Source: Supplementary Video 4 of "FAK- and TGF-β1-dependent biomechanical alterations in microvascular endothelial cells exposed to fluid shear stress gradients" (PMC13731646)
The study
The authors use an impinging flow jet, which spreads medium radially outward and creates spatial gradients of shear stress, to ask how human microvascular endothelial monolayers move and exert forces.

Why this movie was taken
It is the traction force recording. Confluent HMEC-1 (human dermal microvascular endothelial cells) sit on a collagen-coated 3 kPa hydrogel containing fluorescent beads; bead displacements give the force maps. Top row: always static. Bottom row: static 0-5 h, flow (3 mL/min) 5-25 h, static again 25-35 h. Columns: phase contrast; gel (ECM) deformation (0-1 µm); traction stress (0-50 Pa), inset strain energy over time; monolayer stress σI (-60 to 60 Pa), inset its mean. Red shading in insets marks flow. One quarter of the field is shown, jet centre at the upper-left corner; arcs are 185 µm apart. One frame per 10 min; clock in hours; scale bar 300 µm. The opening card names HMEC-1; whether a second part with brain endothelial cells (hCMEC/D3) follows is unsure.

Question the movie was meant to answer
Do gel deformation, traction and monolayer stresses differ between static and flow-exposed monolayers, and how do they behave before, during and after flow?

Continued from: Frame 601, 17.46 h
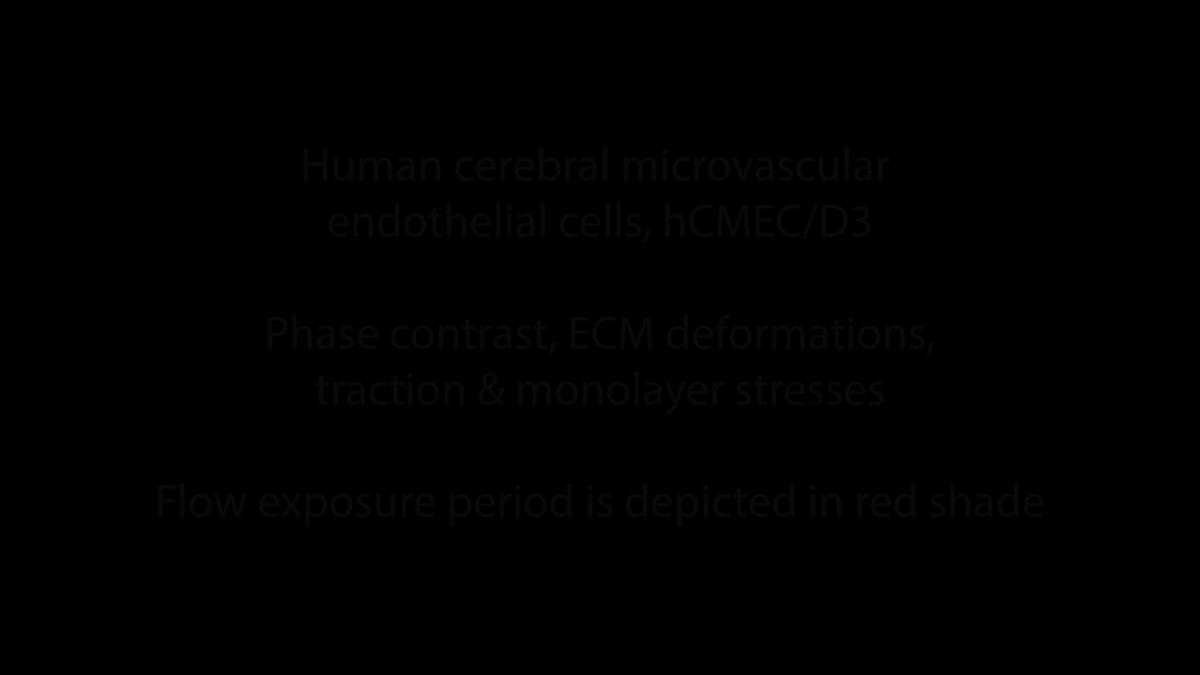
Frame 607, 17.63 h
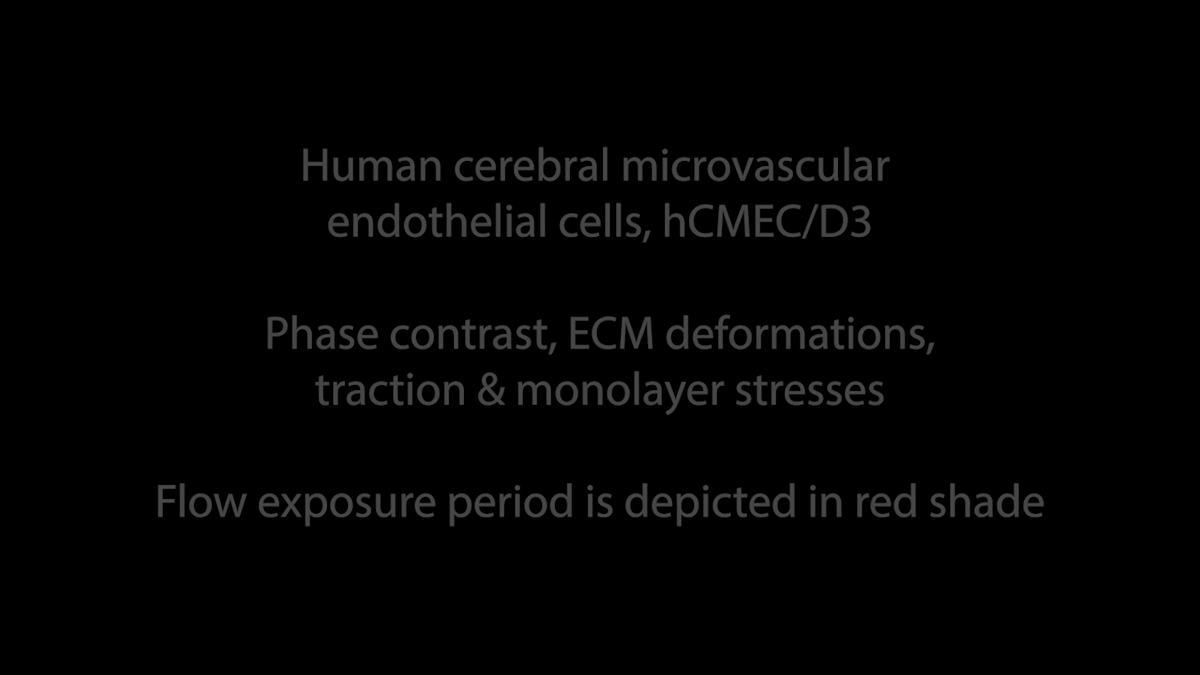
No hCMEC/D3 cells are visible yet, so nothing can be said about how the brain endothelial sheet pulls on its matrix or carries tension. Only the title card brightens. It confirms that the same force measures and a marked flow period will follow, so the two cell types can be compared.

Other work leaves open what their shape should do. Stem-cell-derived human brain endothelial cells do not elongate or align under shear (PMC5543552), whereas hCMEC/D3 itself was found to line up across the flow over about three days and to lose that order within hours of flow stopping (PMC9164338). A day of flow might therefore turn these cells across the radial direction, or leave them unchanged. Either way, myosin activity and adhesion strength can change without visible reorientation, and HMEC-1 here raised its force without clear realignment. Gel deformation, strain energy and sheet tension should be the main evidence for a response.

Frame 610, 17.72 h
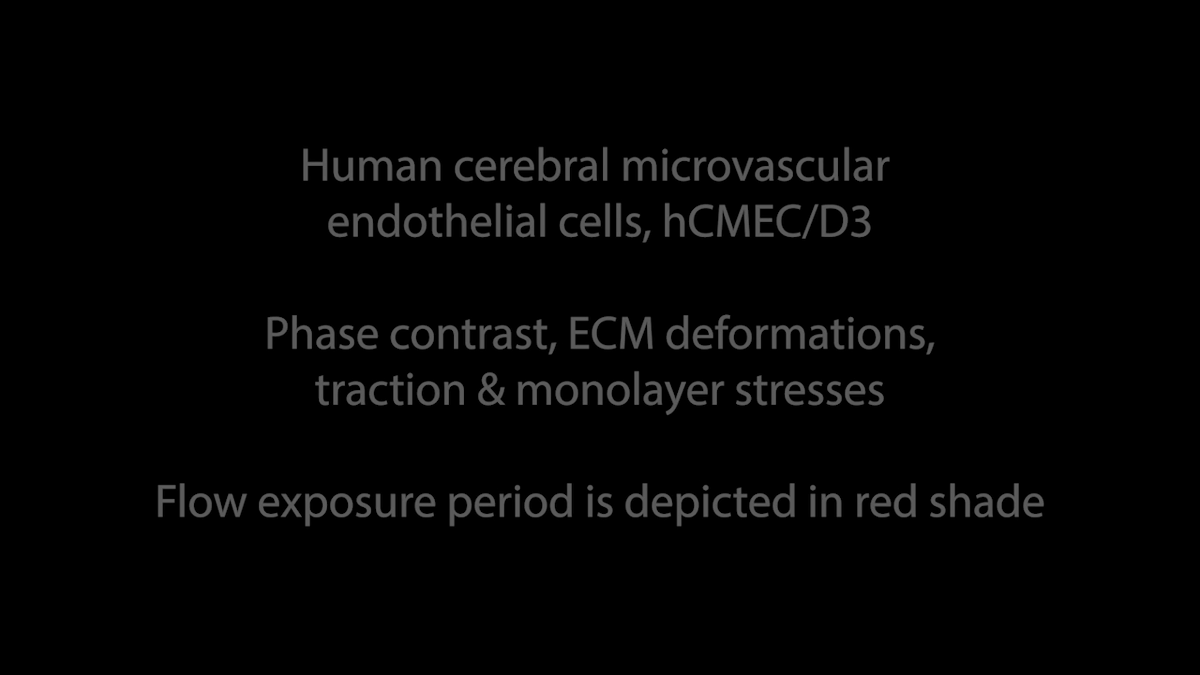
The hCMEC/D3 sheets are still not shown, so their contractile state before flow remains unknown. Only the title card brightens, and the hours in the label do not represent time passing for any cells here.

When the brain endothelial sheets appear, sheet tension and strain energy need to be read together. If hCMEC/D3 cells raise myosin activity under shear while their junctions hold, both measures should probably rise, as they did in HMEC-1. If the cells mainly loosen their grip on the matrix or lower myosin activity, both should fall. A shift of the two in different directions would suggest that force is being redistributed between the cell-matrix adhesions and the junctions, although neither measure identifies the molecules responsible.

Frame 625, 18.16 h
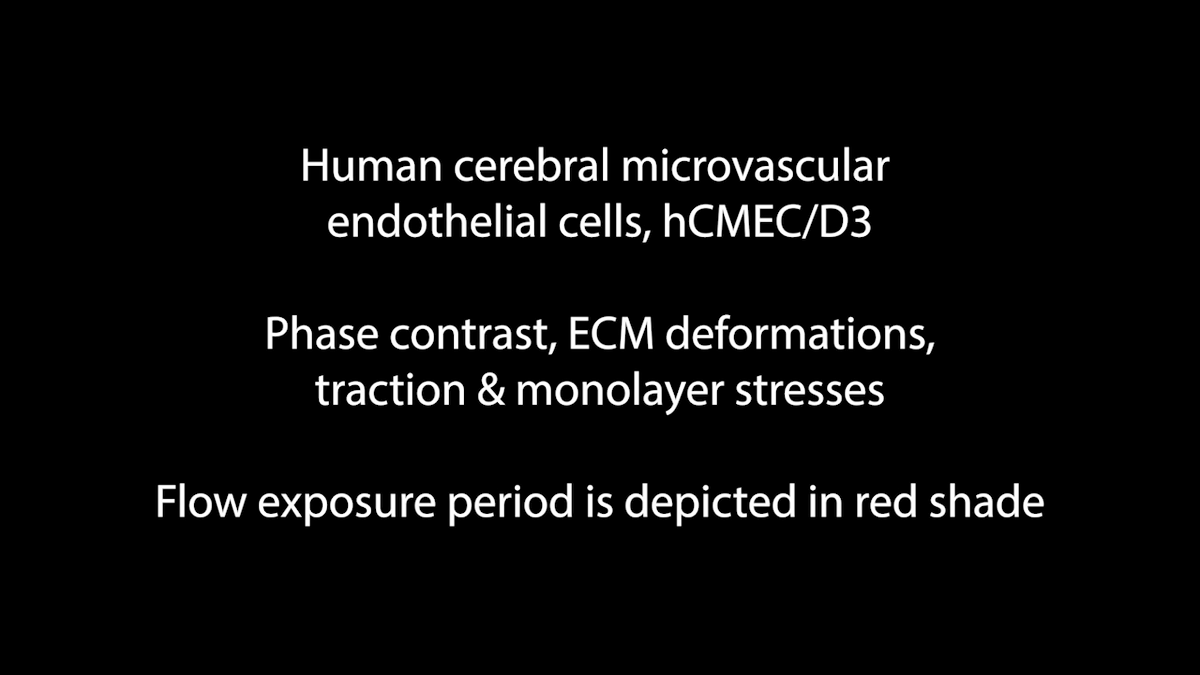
The hCMEC/D3 sheets remain out of view while the title card reaches full brightness, so this interval says nothing about how brain endothelial cells contract or respond to flow.

The card does not say whether this part uses the same flow rate, timing or force scales as the HMEC-1 part. Those need checking before the two cell types are compared, because a sheet that contracts weakly can look strong on a narrower scale. The timing of any change will also help separate causes. A shift that begins and ends with the jet would fit rapid signalling to myosin or direct loading, whereas a change that builds for hours and outlasts the flow, as in HMEC-1, would point to slower remodelling of stress fibres, adhesions or junctions.

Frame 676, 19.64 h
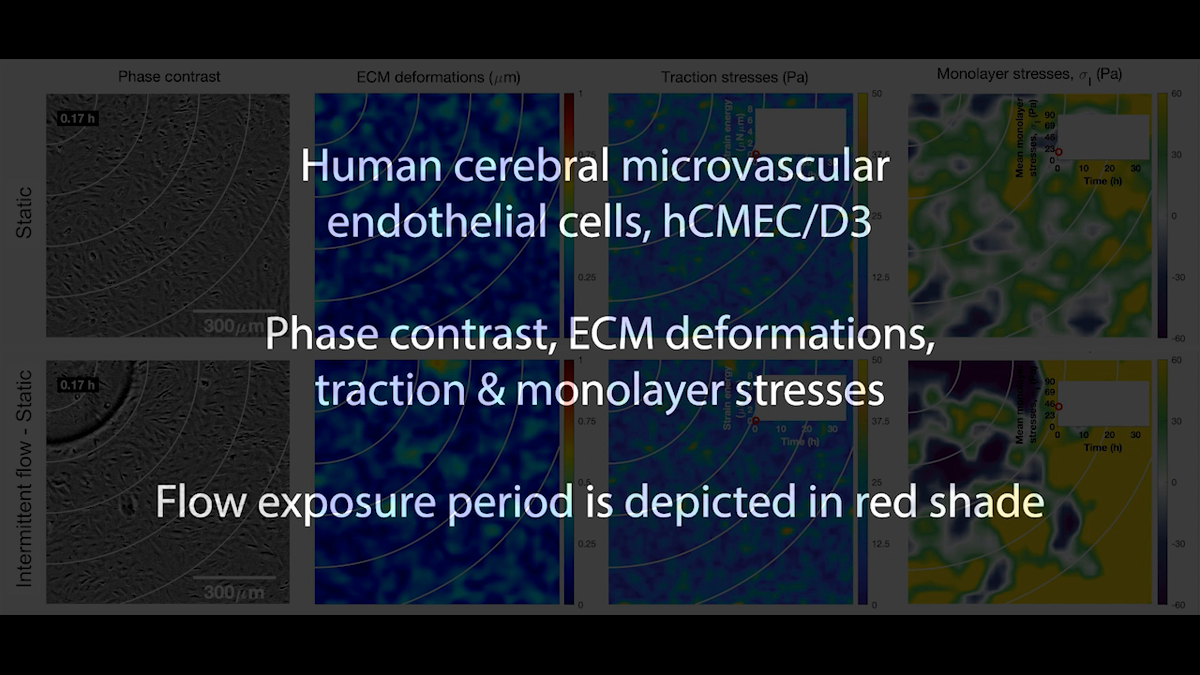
Brain endothelial hCMEC/D3 sheets now appear at 0.17 h on the movie's clock, before flow, and they pull gently on their matrix. Gel patches mostly stay below about 0.3 µm, on the same scale as HMEC-1, and traction is mostly low and finely scattered. These cells may have lower myosin activity, or balance more of their pull at junctions, but the difference need not be one of cell type: HMEC-1 in another recording of this study also pulled weakly, on a 50 Pa traction scale. Neighbouring spindle-shaped cells already line up locally.

The two sheets start unequal. Mean tension is about 15 Pa in the static sheet but about 40 Pa in the future flow sheet, which is compressed near the jet centre and tense farther out. Since stress adds up traction over distance, a slight coordinated outward or inward bias could produce this with similar local pulling, although edge effects in the calculation may contribute. Neither the offset nor the radial pattern is a shear response.

The ±60 Pa stress and 50 Pa traction scales in the background belong to this part, so map intensities cannot be compared directly with HMEC-1.

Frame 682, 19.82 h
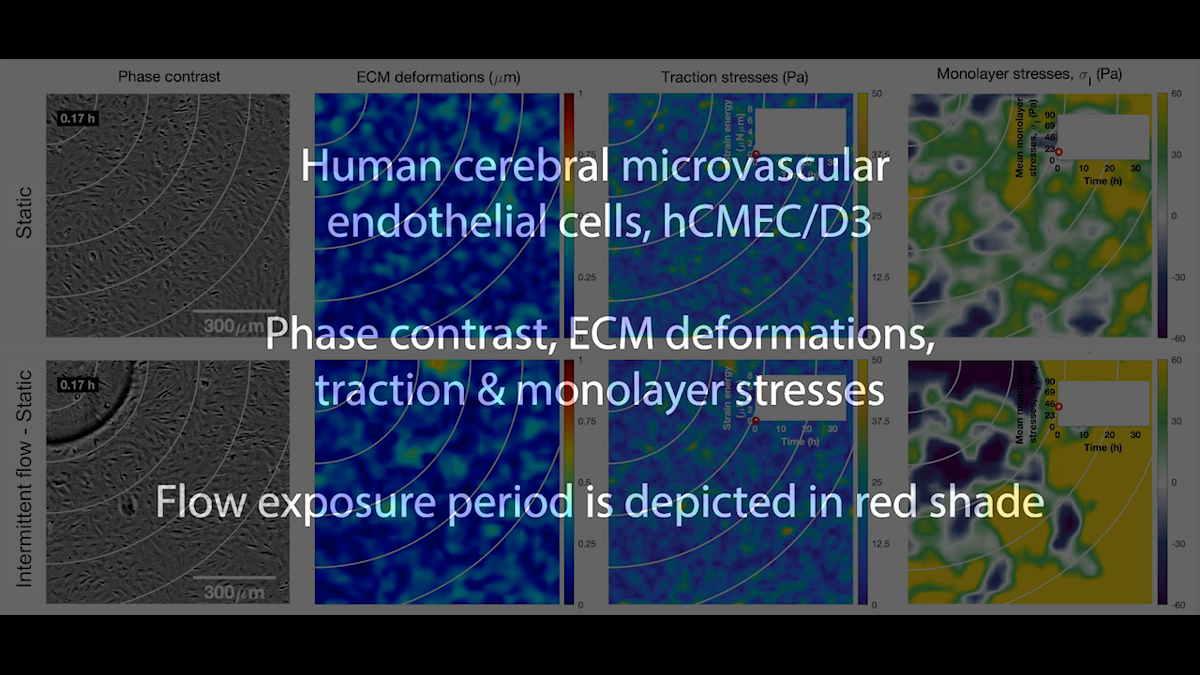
Neither hCMEC/D3 sheet changes: the movie's clock stays at 0.17 h, and the same cells, gel patches and stress domains remain in place as the title fades.

The clearer view supports the reading that these brain endothelial cells do little work on their matrix. The strain energy axis appears to reach only about 8, against 140 for HMEC-1. Because energy stored in an elastic gel grows roughly with the square of its displacement, patches a few times shallower would hold around ten times less, so a modest difference in pull can look very large in energy. The marker itself lies near zero, but a similar first reading misled in HMEC-1, so the baseline should wait for the trace.

Just outside the nozzle's shadow, some spindle-shaped cells already fan outward in the future flow sheet. This is probably local crowding and contact alignment, and cannot be a response to shear not yet applied.

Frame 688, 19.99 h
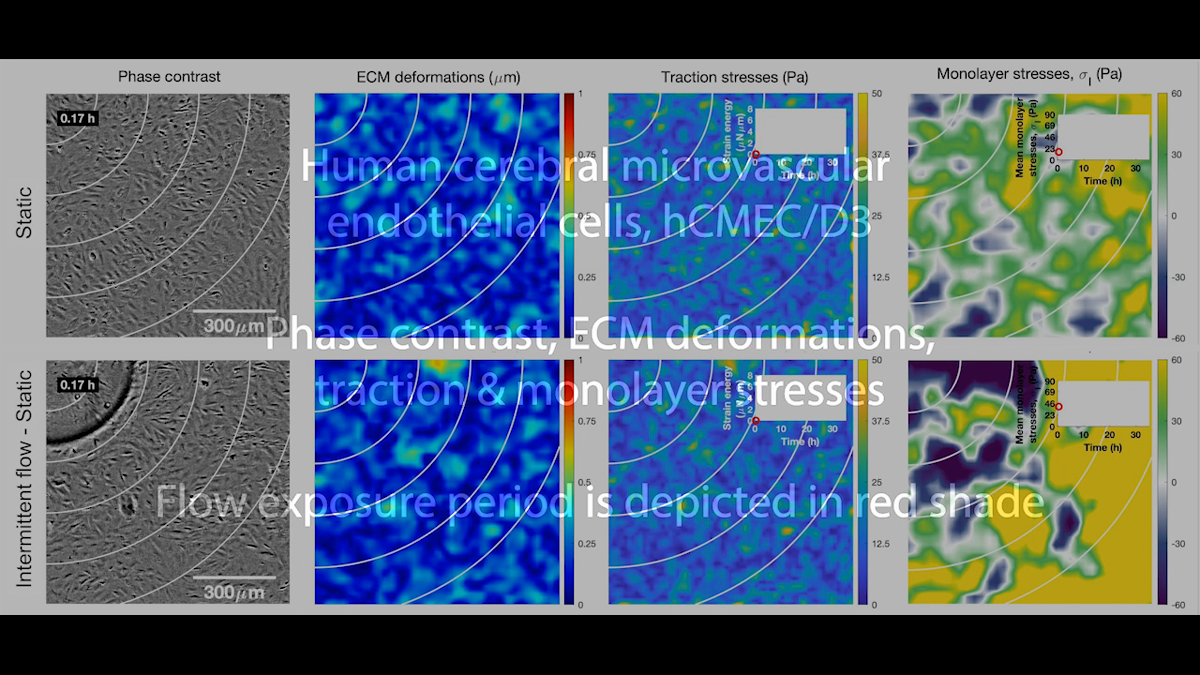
Neither hCMEC/D3 sheet changes. The movie's clock still reads 0.17 h, and the cells, gel patches and stress domains stay in place as the title fades, so this is the same pre-flow time point.

The clearer maps show that these brain endothelial cells carry stress over longer distances than they visibly deform the matrix. Gel patches are mostly below about 100 µm across, whereas stress domains often span 100-250 µm, and the tense region in the future flow sheet extends much farther. This fits tension being passed from cell to cell through junctions, although the stress calculation assumes a continuous sheet and itself smooths over distance.

Much of that tense region already sits at the top of the ±60 Pa scale. If these cells tighten under flow, the map could hide the rise there, so mean tension and strain energy will be the safer guides.

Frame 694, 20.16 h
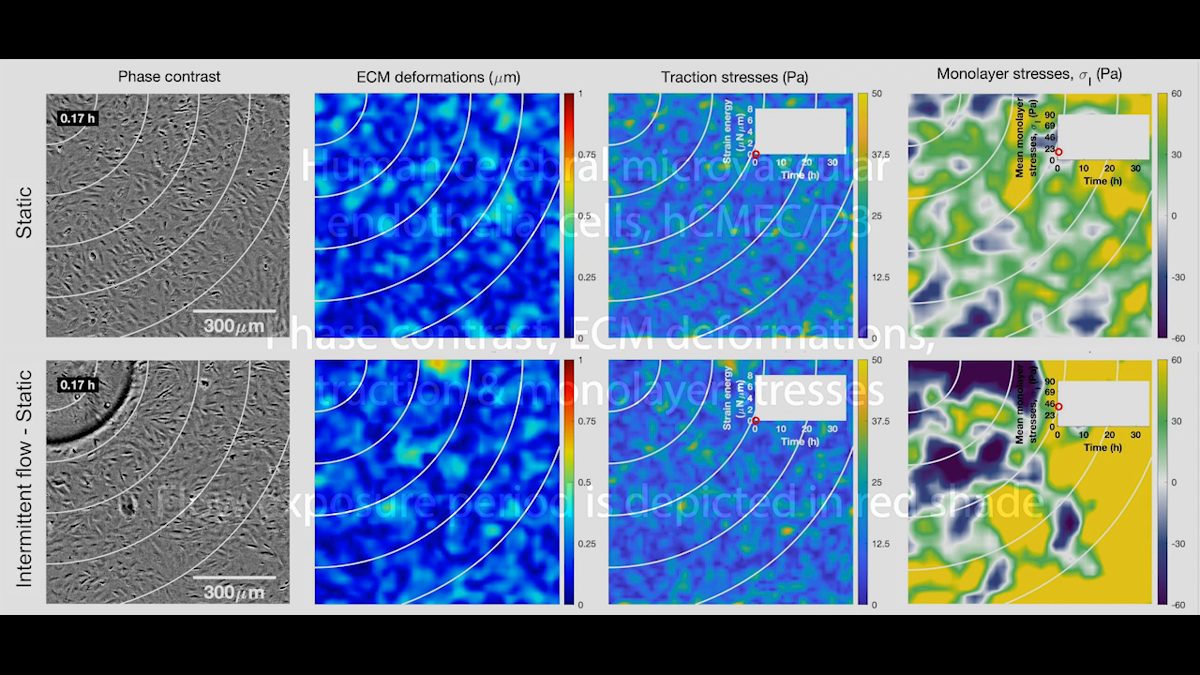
Neither hCMEC/D3 sheet changes: the movie's clock still reads 0.17 h, and the same cells, gel patches and stress domains persist as the title fades, so this is still a single pre-flow time point.

The clearer maps support the earlier idea that a slight coordinated bias, not stronger local pulling, sets the sheet's stress pattern. In the future flow sheet, traction is similarly low and finely scattered beneath the compressed domain near the jet centre and the tense region farther out. Whether brain endothelial cells are squeezed or stretched therefore probably depends on how many small pulls add up in direction across the sheet.

One small gel patch near the edge of the mapped area is an exception, reaching roughly 0.6 µm beside a strong traction spot. It probably marks a few unusually contractile cells, although an edge effect is possible, and it should not be counted later as a shear response.

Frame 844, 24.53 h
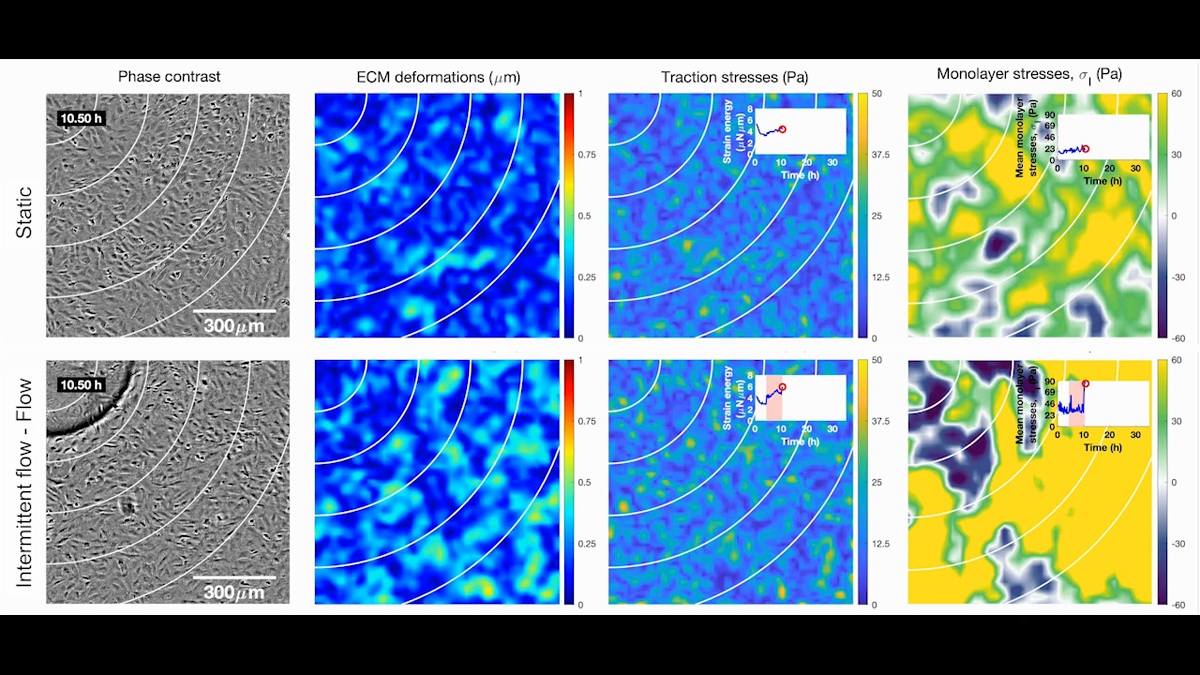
The flow-exposed brain endothelial sheet pulls harder on its matrix as soon as the jet starts, which in this part is at about 4.2 h. Strain energy first falls in both sheets, from about 5 to 3.4 in the static one and from about 4 to 2.8 in the other, probably as the cells settle after handling. In the flow sheet it then steps to about 4.4 within 10 min and climbs to around 5 by 9-10 h, with wider gel deformation. The static sheet recovers to about 4.5, so much of the slower rise is shared, but the step is not.

Unlike in HMEC-1, sheet tension does not hold an early step: it spikes briefly near 5 h, returns to about 30 Pa, then jumps to about 85 Pa at the end. Early flow probably strengthens small local pulls that largely cancel across the sheet. The late jump could mean coordinated pulling, but strain energy rises by only about a fifth with it, so a calculation or gel-shift effect remains possible.

Direct jet loading is an unlikely cause of the step, since a cell-free gel in this study barely moved when the same flow came on.

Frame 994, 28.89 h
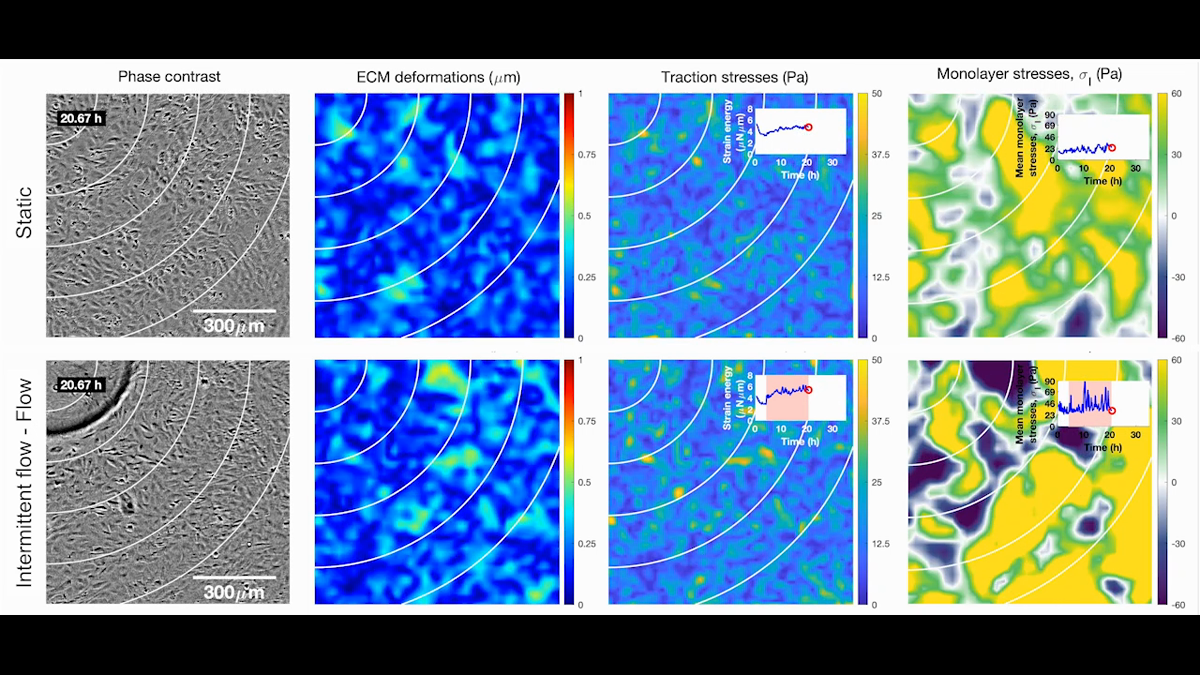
The brain endothelial sheet reaches a contractile near-plateau under continuing flow, without the steep climb seen in HMEC-1. From 10.50 to 20.67 h its strain energy fluctuates around 5-5.5, while the static sheet stays near 4.5-5, so the gap between them hardly grows. These cells probably raise myosin activity early and then adapt, with little further reinforcement of stress fibres and adhesions.

The tension jump at 10.50 h was a brief spike, not the start of coordinated pulling. Mean tension is back near 30-40 Pa by 12.17 h, and later spikes to 60-78 Pa also collapse, most without a matching change in strain energy, though the two tallest come with small bumps. Spikes this short probably reflect small gel or focus shifts during flow, although bursts of coordinated pulling cannot be excluded.

Some local stresses do change. Compression right at the jet centre eases: it held more than half of that zone before flow and only about a quarter now, so the cells there are less squeezed while the jet runs. Just outside it, compressed domains keep rearranging. Far from the jet a compressed pocket recurs in roughly the same place, shrinking during tension spikes and then returning. No realignment along or across the radial flow appears.

